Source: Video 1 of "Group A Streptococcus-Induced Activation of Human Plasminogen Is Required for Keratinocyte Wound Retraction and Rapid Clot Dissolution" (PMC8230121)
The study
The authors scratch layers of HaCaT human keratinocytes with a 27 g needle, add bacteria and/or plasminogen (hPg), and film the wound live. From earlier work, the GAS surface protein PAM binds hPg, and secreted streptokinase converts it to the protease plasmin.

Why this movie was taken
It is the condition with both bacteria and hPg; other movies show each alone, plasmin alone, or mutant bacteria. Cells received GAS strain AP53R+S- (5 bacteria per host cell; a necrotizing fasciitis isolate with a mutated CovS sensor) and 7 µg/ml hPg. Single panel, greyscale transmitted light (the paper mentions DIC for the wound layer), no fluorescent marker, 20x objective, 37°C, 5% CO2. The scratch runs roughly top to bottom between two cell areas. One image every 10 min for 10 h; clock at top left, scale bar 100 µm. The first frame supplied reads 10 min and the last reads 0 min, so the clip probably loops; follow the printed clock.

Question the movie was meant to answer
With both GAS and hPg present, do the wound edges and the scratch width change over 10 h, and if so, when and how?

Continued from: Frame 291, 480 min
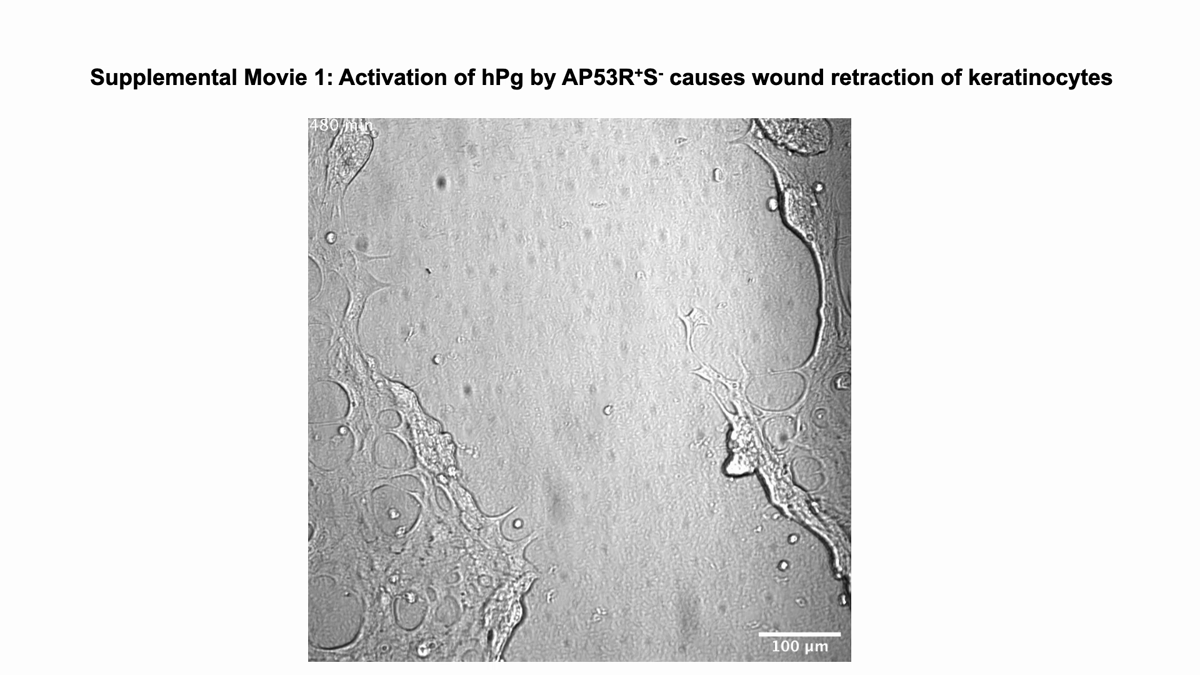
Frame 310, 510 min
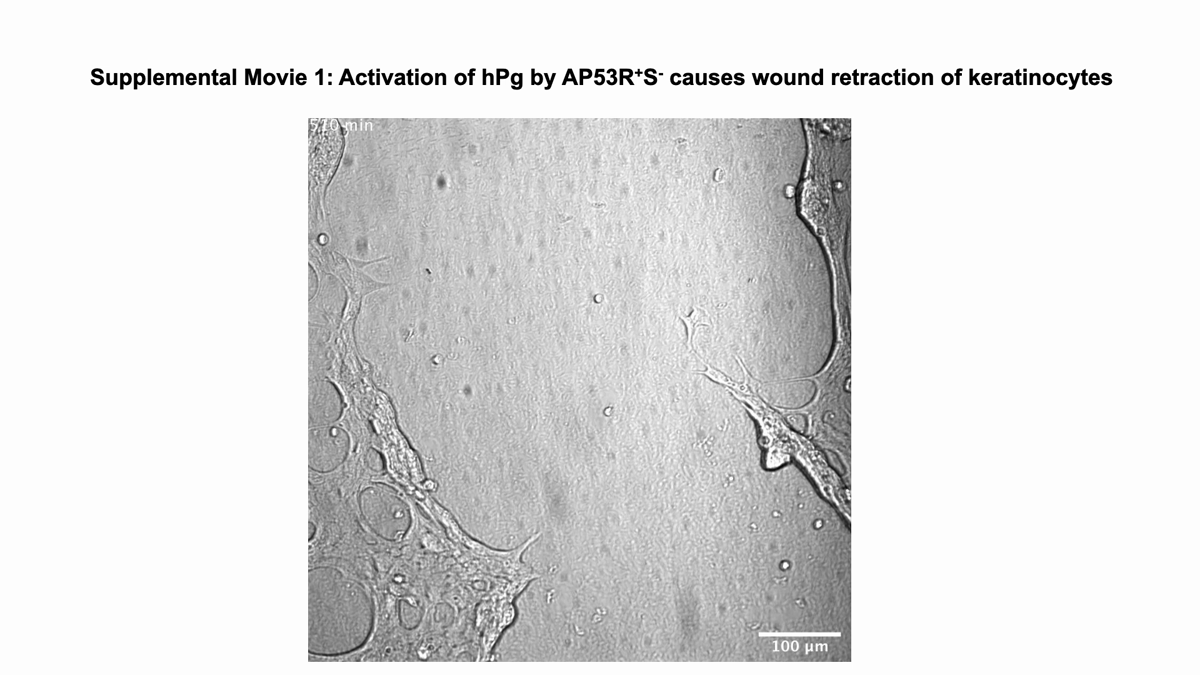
The keratinocyte sheet keeps retracting from both margins, each side pivoting around its few surviving attachments. On the upper right, a pointed corner lets go between 480 and 490 min and recoils about 50 µm, and the edge below it then draws back more slowly. The lower right bundle retreats roughly 45 µm, a little faster in each 10 min step, while its tip near the fan stays pinned. It therefore straightens into a taut cord, and the openings behind it narrow or disappear. Contraction is probably now gathering the net into cables because matrix no longer holds it open.

On the left, the cord facing the bundle thins and pulls back about 35 µm, and the upper patch recoils too, yet the spiked lower corner holds. At the bundle's level the gap widens from roughly 330 to 420 µm. One rounded cell crosses the gap at about 100 µm per 10 min, too fast for keratinocyte migration, so it is probably detached and drifting. Continued loss of anchorage fits plasmin proteolysis, but toxins remain possible.

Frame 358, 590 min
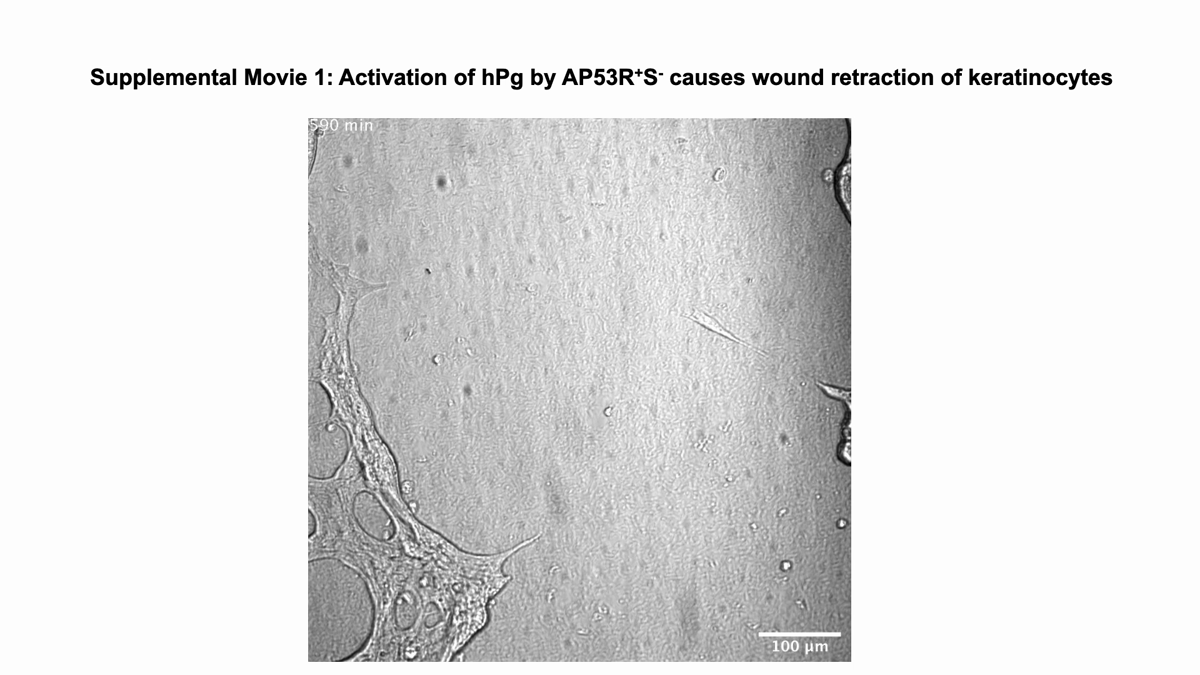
The keratinocyte sheet now loses its last firm hold on the right: the pinned tip of the lower bundle holds until about 520 min, then recoils roughly 110 µm by about 550 min, followed by slower creep of about 35 µm. The curved edge above leaves the field over the same period. This fast slip followed by slow contraction fits linked cells shedding stored tension once a surviving anchor fails. At bundle level the gap grows from roughly 420 to 550 µm, and more where the right margin is out of view.

The fan does not follow. By 540 min it is a spindle pointing after the bundle, with a thin thread behind it, so the fine tether between them probably still held and pulled it straight.

On the left, retreat is slower: the cord draws in about 20–35 µm while the spiked corner still holds. Patchy anchorage loss persists, consistent with plasmin but not proof of it. No cells advance.

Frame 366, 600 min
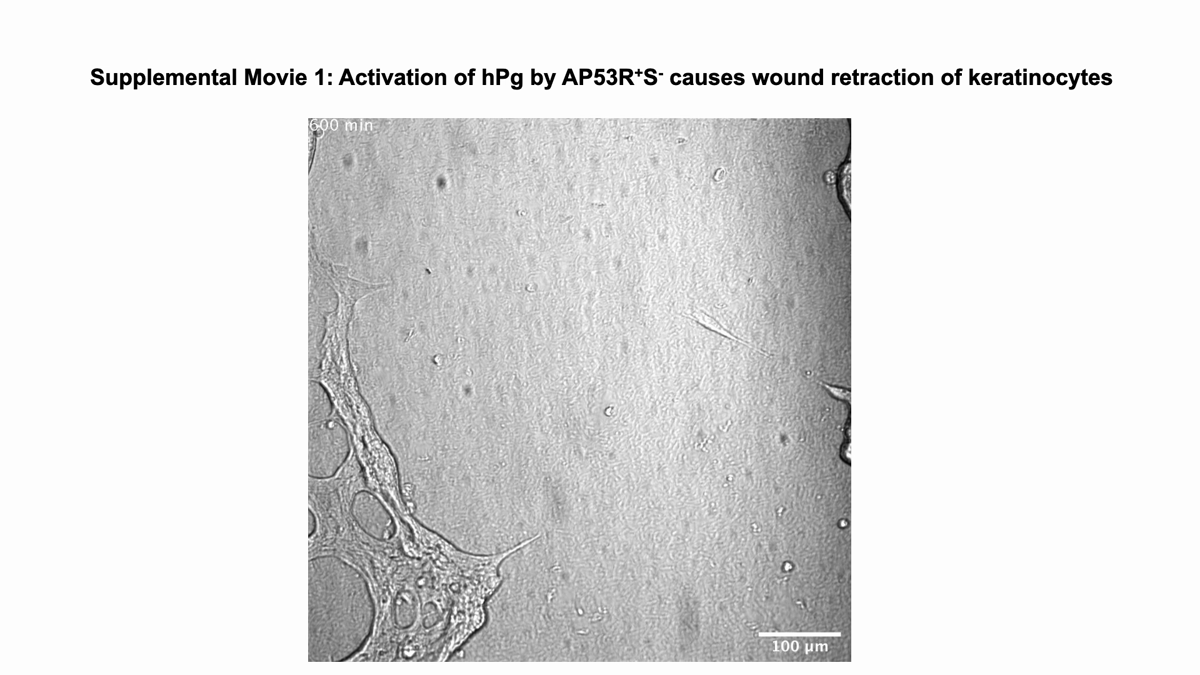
The keratinocyte sheet is now only creeping, because its tension on the right has largely been spent since the last firm anchor failed. The tip of the lower right bundle draws back roughly 10 µm in these 10 min, far slower than its earlier recoil. The left cord and its spiked corner barely move, so those attachments still carry load. The isolated spindle keeps its length and position, so it no longer appears to be pulled along by the retreating bundle.

Over 10 h, then, the wound never closes. Its upper margins creep forward slightly until about 200–230 min, while the sheet loosens internally from about 150 min; the margins give way by about 390 min, and widening is fastest from about 440 to 550 min as anchors break in turn. This order fits gradual plasmin cleavage of matrix or adhesions, with the cells' own contraction doing the pulling. Companion wounds support that reading: with bacteria alone, hPg alone, or streptokinase-null bacteria plus hPg, the edges stay roughly in place or advance, whereas purified plasmin pulls them back within about 10 min. Toxins alone are therefore an unlikely cause, though they could assist.

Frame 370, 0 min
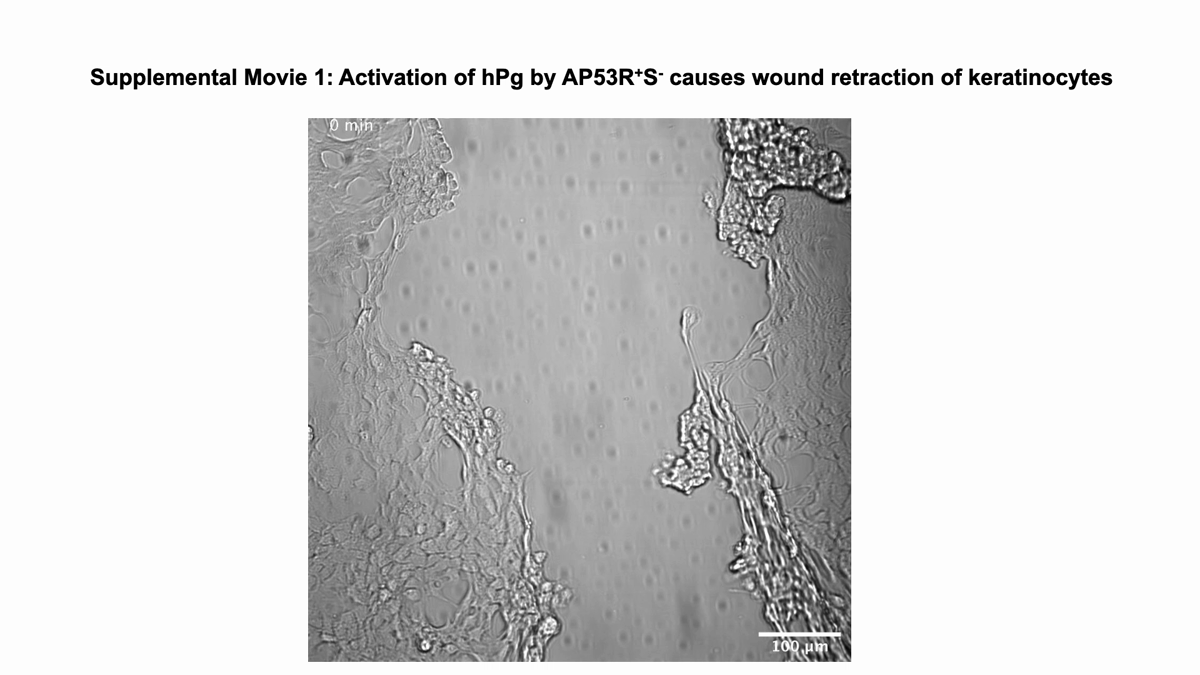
The keratinocytes have not recovered: the clock has looped to 0 min, so this is the sheet before the 10 h of retraction. At 0 min it already has the folded flap, the bulb-tipped strand and openings behind the right arch, so these came from the scratch or existed before it, rather than from plasmin acting during the movie.

Set against 600 min, both margins lose ground. Level with the hanging clump, the gap grows from about 170 to 550 µm, partly because that loose clump is drawn away. One end of the isolated spindle still lies within about 10 µm of the original bulb, showing how long a single attachment can last.

The gap floor is smooth at 0 min but covered in fine, wormlike texture at 600 min. This is probably GAS chains multiplying: a similar texture covers the floor in the companion wound with bacteria alone, but not in those with hPg or plasmin alone. More bacteria would supply more streptokinase and PAM, but also more toxins. Since the bacteria-only wound shows no such retreat, growth alone does not explain the late acceleration; hPg must also be present.

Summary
Keratinocytes in a scratched sheet pull on one another through junctions and resist that pull by gripping matrix. Here the pull wins slowly. From 0 to about 70 min, cells freed by the needle contract into compact masses while attached edge cells flatten and hold. From about 70 to 200–230 min the upper margins creep roughly 10–20 µm into the gap, but from about 150 min the sheet loosens internally, and by 310 min it is a net of linked cells around rounded openings. These openings reach the gap by 390 min, and the margins break open locally. From about 440 to 550 min the remaining anchors fail one after another: each holds, slips quickly and then creeps, and the edges gather into thick cords. By 600 min the sheet only creeps.

From other work, PAM-bound plasminogen activated by streptokinase yields plasmin [PMC7948469], which could cut matrix or adhesion proteins. In glial cells plasmin also cleaves the receptor PAR1 and cell processes retract [PMC3568866], so signalling is possible too. The cells' own contraction probably supplies the force. Neither plasmin nor its targets are visible here.

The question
Yes: the margins retract and the scratch widens, after only a slight, reversed forward creep. Gap width changes little from 0 to 310 min, widens locally by 390 min, and widens clearly from about 440 min, fastest until about 550 min. Level with the hanging clump it grows from about 170 µm at 0 min to 550 µm at 600 min, partly because that loose clump is drawn away. Comparing 0, 390 and 510 min shows this best. The movie answers "whether" and "when" clearly, but "how" only partly: it shows anchorage failing under tension in linked cells. The companion movies, one wound each, narrow the cause. Edges stay roughly in place with bacteria alone, and hold or advance in places with hPg alone or streptokinase-null bacteria plus hPg, whereas purified plasmin pulls them back within about 10 min. Plasmin made through streptokinase is therefore the likeliest driver, and toxins alone look insufficient. Two cautions remain: rounded openings also form in the hPg-only and mutant wounds, so the net is not a plasmin signature, and the PAM-null wound still widens locally where holes open into it.

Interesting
1. Cell–cell links outlast matrix grip: the sheet becomes a net (310–390 min) and then cords (510 min), as it also does, much faster, in purified plasmin. Proteolysis may spare many junctions. I am fairly confident of the order, less of the cause. Image E-cadherin, paxillin and fibronectin, with aprotinin to block plasmin and blebbistatin to remove tension.

2. The fan-tipped cell keeps its attachment near its original place throughout, while the neighbouring bundle recoils. Its matrix may be protected, its adhesions stronger, or its load lower. The persistence is clear; the reason is a guess. Map local matrix loss and traction forces.

3. The gap floor, smooth at 0 min, has specks by 310 min and dense wormlike texture later, as retraction accelerates. These are probably growing GAS chains, since the bacteria-only wound gains a similar texture, yet without retracting. Growth might raise plasmin output past a threshold only when hPg is present. Confidence in the threshold is low. Use fluorescent GAS with a plasmin substrate, and stop growth midway.

